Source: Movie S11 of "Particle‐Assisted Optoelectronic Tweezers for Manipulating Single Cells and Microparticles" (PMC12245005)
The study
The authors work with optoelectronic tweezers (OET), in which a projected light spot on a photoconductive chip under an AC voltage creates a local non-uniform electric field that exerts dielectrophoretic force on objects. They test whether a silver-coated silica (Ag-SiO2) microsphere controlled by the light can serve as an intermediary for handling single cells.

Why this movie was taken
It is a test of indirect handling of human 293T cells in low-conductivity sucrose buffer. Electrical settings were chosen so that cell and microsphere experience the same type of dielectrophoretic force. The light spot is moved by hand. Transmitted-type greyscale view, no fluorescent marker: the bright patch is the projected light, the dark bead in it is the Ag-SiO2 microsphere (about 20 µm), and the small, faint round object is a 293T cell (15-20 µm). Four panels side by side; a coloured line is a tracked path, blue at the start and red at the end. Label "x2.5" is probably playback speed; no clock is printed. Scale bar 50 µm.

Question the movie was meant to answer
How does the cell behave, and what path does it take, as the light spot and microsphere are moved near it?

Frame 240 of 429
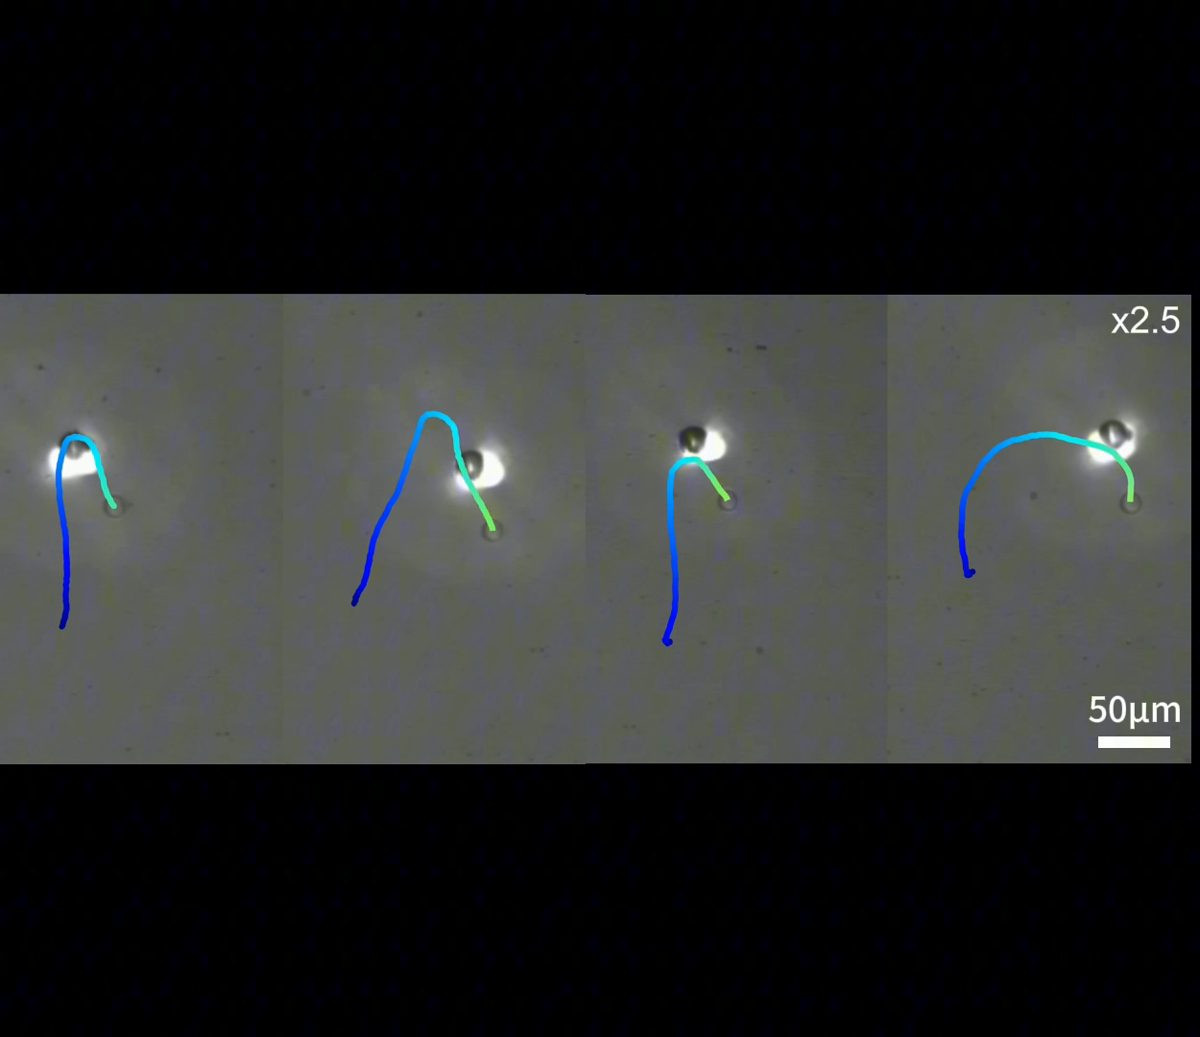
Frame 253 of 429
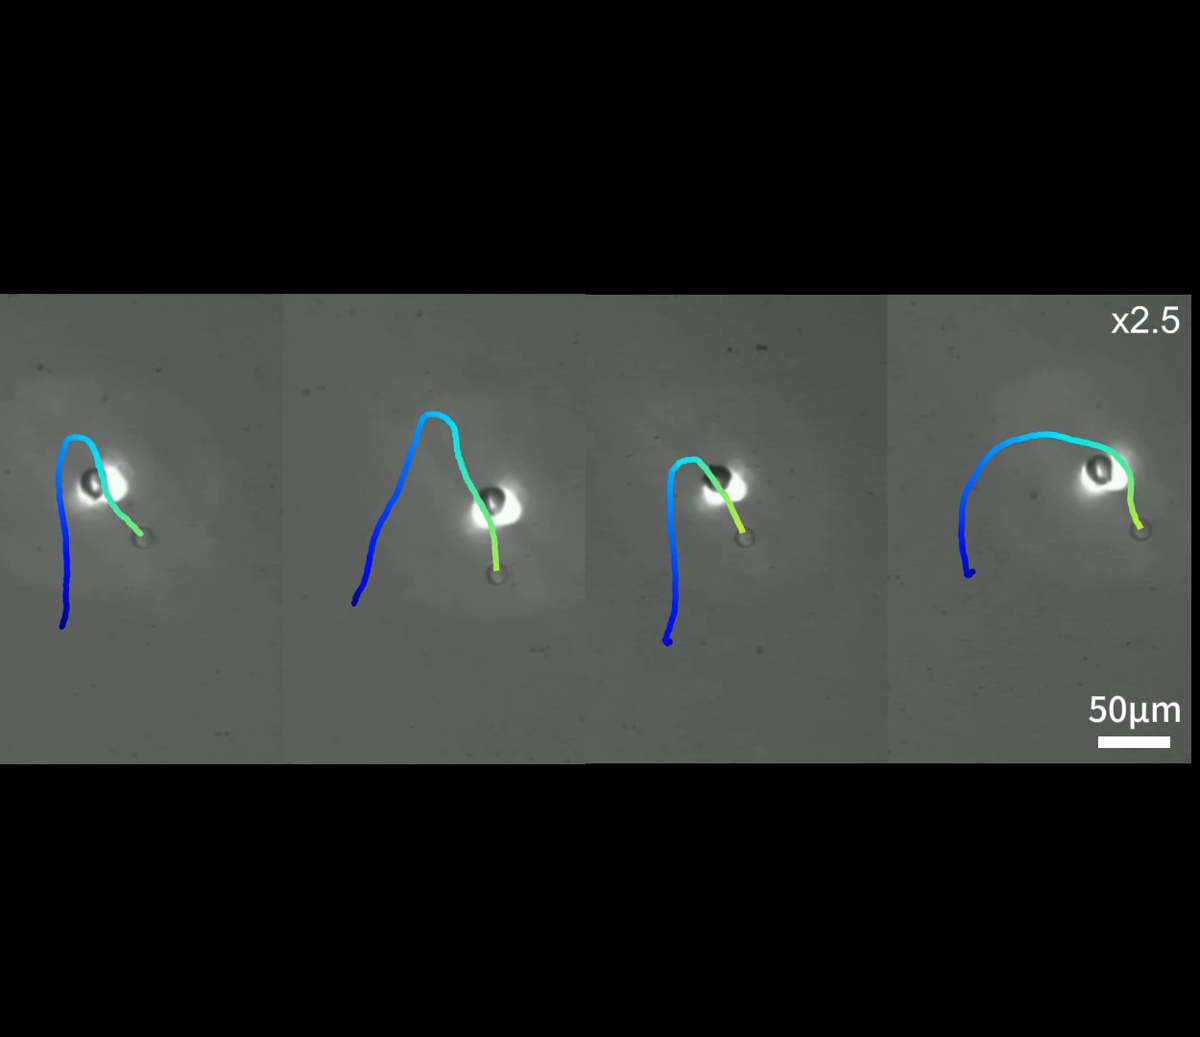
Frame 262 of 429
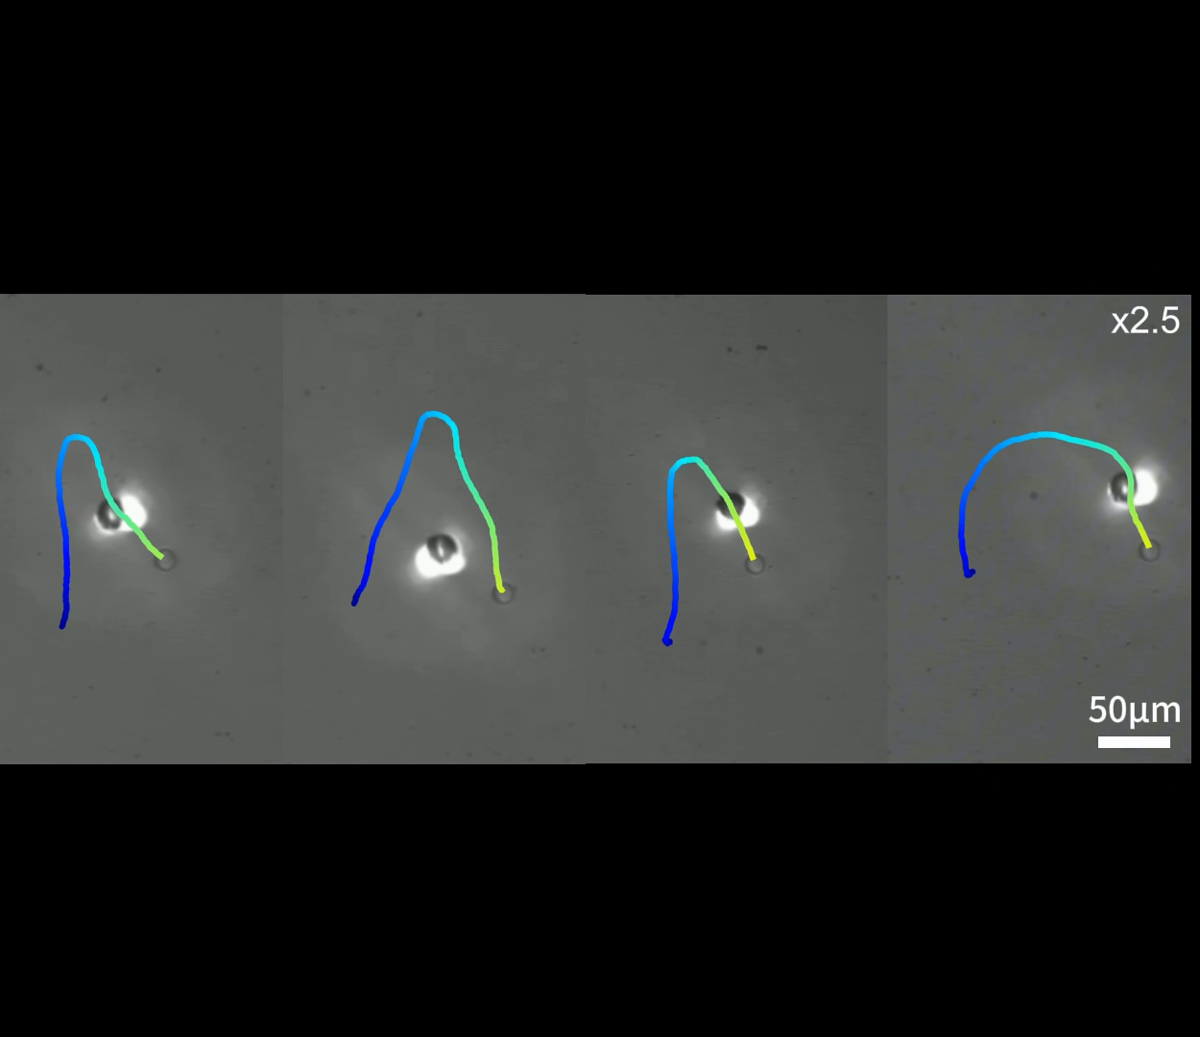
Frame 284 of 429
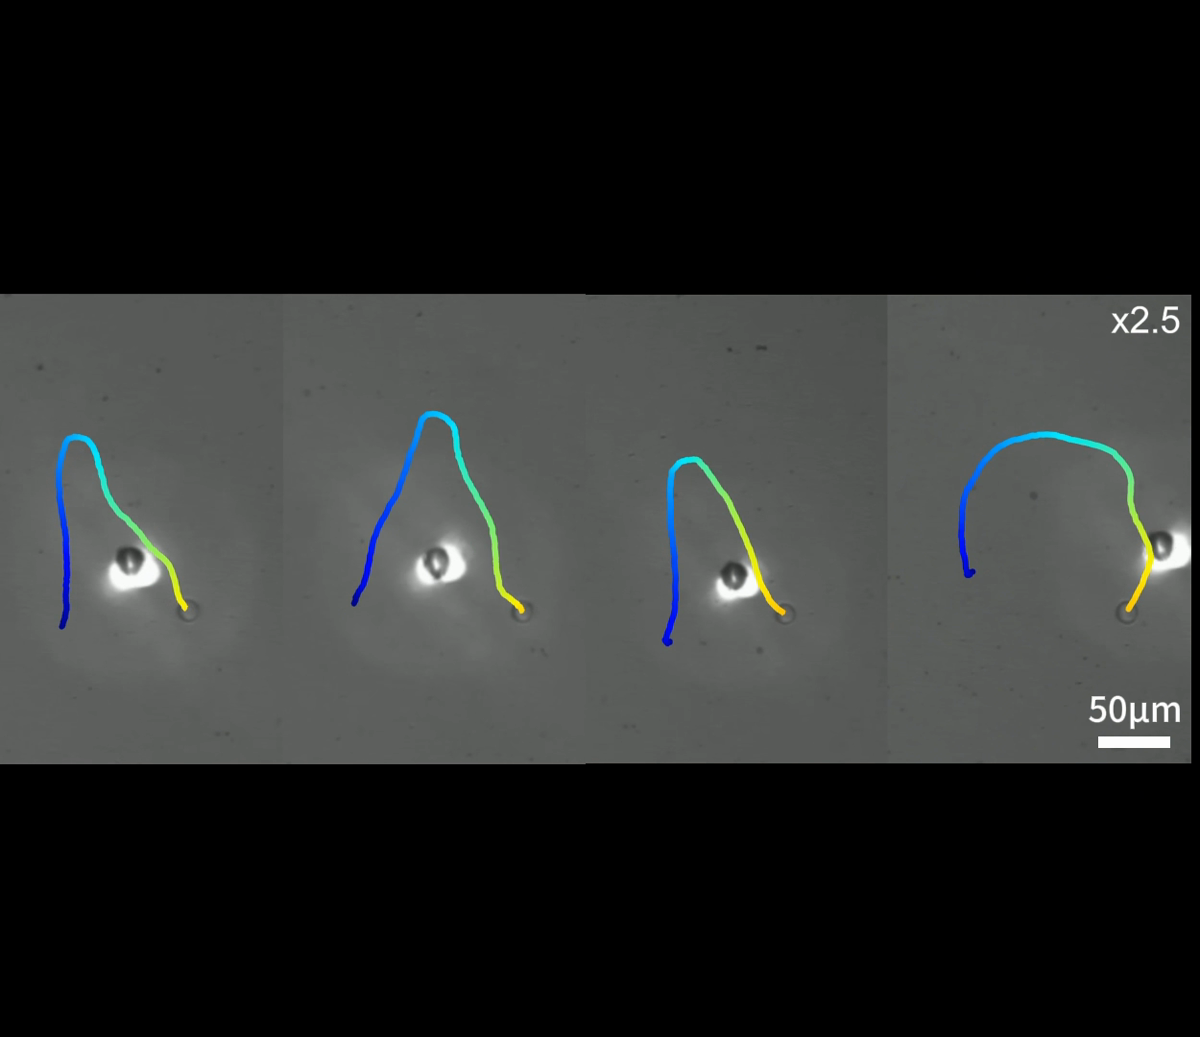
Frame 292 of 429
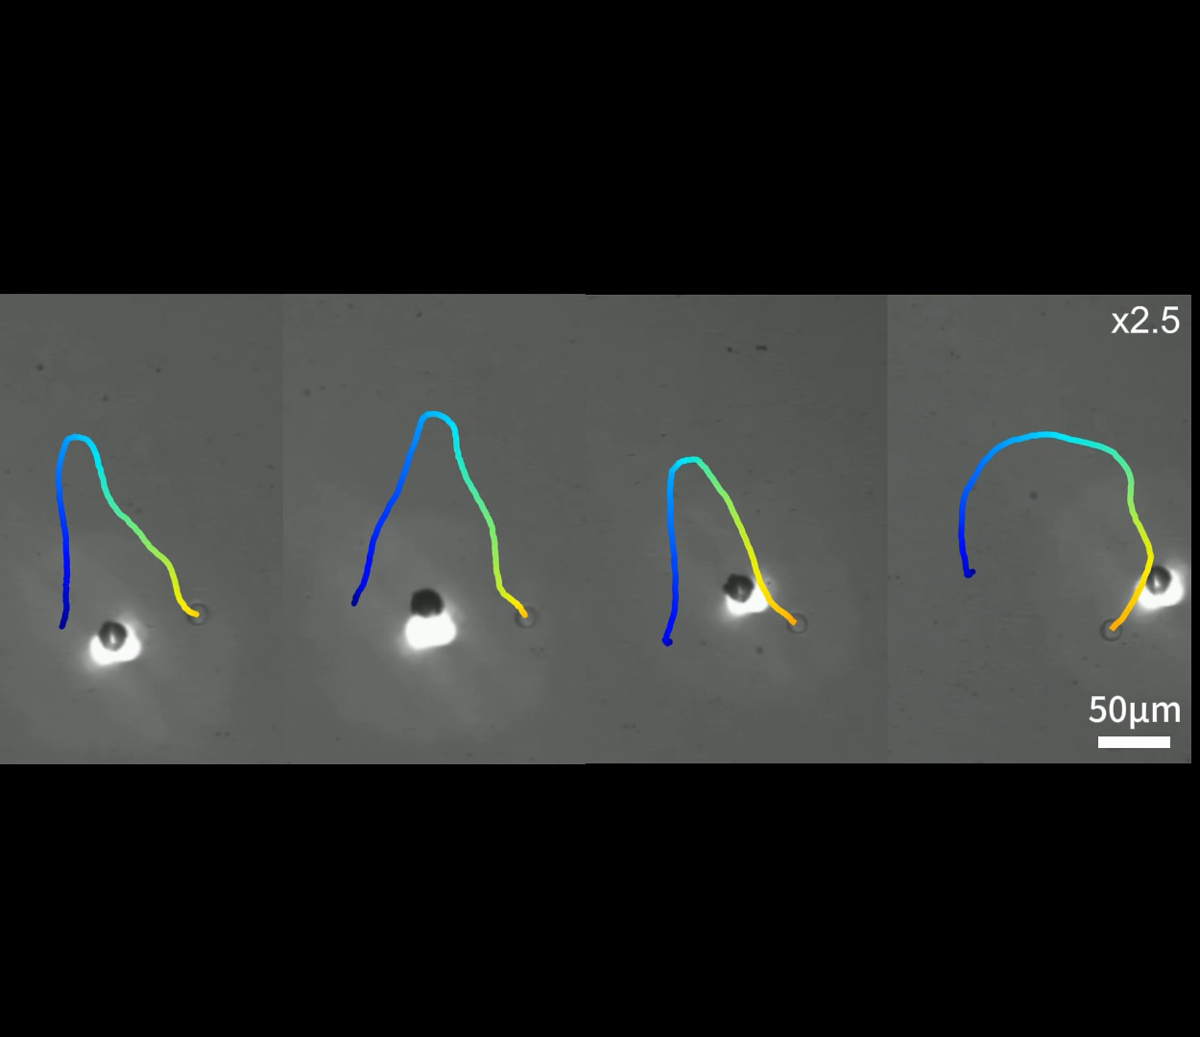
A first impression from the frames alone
A natural relaxation test favours a steep, dipole-like fall-off. The cell drifts outward ever more slowly while its bead barely moves, and the gap grows from about 53 to 69 µm. With negligible inertia, speed reports local force or flow. My rough calculation takes about 2 µm per frame at 50 µm as the anchor. An inverse-fourth law then predicts about 71 µm after 22 frames, and an inverse-square law about 78 µm. The measured gap is closer to the former. The first cell gives a second such relaxation at about 360-376. Light side and small bead motion are uncontrolled, so this leans toward dipoles but is not a fit.

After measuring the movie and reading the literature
Pushed cell slows as it leaves parked bead
When a silver-coated bead is held still, the cell it was pushing keeps gliding away and slows, in both of two episodes examined, but the two disagree on how steeply the push falls with distance and the cell also drifts sideways, so no distance law is established.

Tests that would settle the claim come first: a drift tracer failed, voltage scaling cannot be run (all cell pushing is at 10 Vpp), and no other movie gave a usable parked-bead episode (0 of 3 opened). The claim must therefore stay narrow.

The movie shows 293T cells pushed by a light-held silver-coated bead at 10 Vpp and 250 kHz. The finding is that a cell's decelerating drift beside a nearly parked bead favours a steep, dipole-like law.

The natural experiment exists, with trimmed limits. At frame 262 the bead is still moving; it is stationary to about half a pixel from 265 to 287. Over those 22 frames the gap widens from 56.2 to 71.2 um, and the bead does not recede. The cell slows, but only in the second half: 0.77, 0.85, 0.70 and 0.53 um per frame in successive windows.

A free power-law fit gives an exponent of 3.2, bootstrap 2.5 to 3.9. Inverse-cube and inverse-fourth fit slightly better than inverse-square; an exponential is as good. That interval is optimistic: overlapping sub-windows give 2.2 and 4.7. Cell 1's shorter episode gives 2.0 to 2.5 and prefers inverse-square to inverse-fourth, though its bead is still settling and its panel then freezes. So 2 of 2 episodes slow, but only 1 of 2 leans toward inverse-fourth.

Direction is a further problem. The bead-to-cell line lies 26 to 31 degrees below horizontal, yet the cell's downward speed stays near 0.55 um per frame while its horizontal speed halves. Pure bead repulsion would reduce both, so drift, flow or a light-driven force is mixed in.

The likely physics is ordinary. Movie 10 is captioned attractive at 50 kHz and repulsive at 250 kHz. Point dipoles near a chamber floor give an effective exponent of 3.4 to 4.6 at these distances, so a steep fall is expected. Mechanism was not tested here. Movie 12's pooled speed was flat with distance, which goes against this, but a third of frames were lost and the operator controlled distance.

The paper already plots steep force-distance curves for bead pairs from speed and Stokes drag (Fig 4D-F) and cell distance against speed (Fig 6H), and states that its particles cannot be treated as dipoles. I found no parked-bead relaxation or cell exponent there. Related repulsion and speed-to-force work is published.

Verdict: slowing is real in two episodes; 'steep' is weakly favoured in one; 'inverse-fourth' is compatible with one and disfavoured by the other.

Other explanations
1. Shallow (inverse-square-like) effective law: best of the tested exponents for cell 1, equals the best fit in cell 2's 265-280 window (0.313), modestly worse over 265-287 (0.362 vs 0.308); Fig 6H also gives 2.3-2.7. Not excluded, about 35% as the effective local exponent.
2. Screened/exponential fall-off set by chamber height: fits as well (L 20 um). SU-8 2025 at 2000 rpm plus about 5 um NOA61 is, from general knowledge, about 45 um high, not the simulated 99 um. Not distinguishable from a power law.
3. Background or light-driven flow: constant y-velocity and outward 0.47 um/frame at 80-95 um in this panel (10 points). Likely contributes; unlikely to be all, since x-speed halves. Dust control failed (shifts hit search limits).
4. The light's positive-DEP pull subtracts from repulsion (paper's force model, Fig 5D,E); light and bead nearly concentric, so inseparable.
5. Bead recession: rejected for cell 2; not for the first part of cell 1's episode.
6. Playback artefact: panels freeze at the end and panel 4 repeats frames; cell 2 moves through 265-287, but uniform timing of panel 2 is not proven.

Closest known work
Nearest, opened: PMC12245005 (the source). Same system, force-distance curves for bead pairs and distance-speed bars for cells. Left over: a parked-bead cell relaxation at 56-71 um with a poorly fixed exponent.
PMC6190311 (opened, passages): numerical study; similar DEP particles in a plane perpendicular to the AC field repel, dissimilar attract, bounded chip included. Same mechanism; no light-held bead, no measured cell exponent.
PMC11775524 (opened, passages): pair force against separation in an AC field from particle speed by 6*pi*eta*R*v. Same method; different particles, geometry and sign.
PMC4094478 (search listing only): cell-cell dipole interaction in DEP devices.
PMC5013433 (search listing only): silver-coated beads moved by OET.
Searches: checks, openly licensed titles and abstracts only.

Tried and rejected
First reader's extrapolation: the arithmetic reproduces (70.9 um for n=4, 78.2 for n=2), but it starts while the bead is moving and anchors on 2 um/frame at 50 um, a pushing speed. At 56-60 um pushing speed in this panel averages 1.66 um/frame against 0.77 in the parked window at 58 um, so the anchor need not hold; bead-position error of about 5 um and bead-driven flow may explain part.
Pooled speed against distance, all panels: n = 2.0 (1.0-3.3) at 40-75 um; per-panel values 3.2, 3.6, 5.2, 0.5. Not usable as a law: the operator chases the cell, bead localisation errs by several um, panels 3 and 4 lose the cell after about 225 and 296.
Movie 12 pooled: flat, n = -0.2 (-0.6 to 0.5), 122 of 348 frames lost, distance confounded by steering. Against my reading at face value, but a weak test.
Other intervals with a still light in panels 1 and 2 (92-101, 104-113, 306-315) were not fitted separately.
Loading and tracking attempts that failed by code or bad seeds: checks.

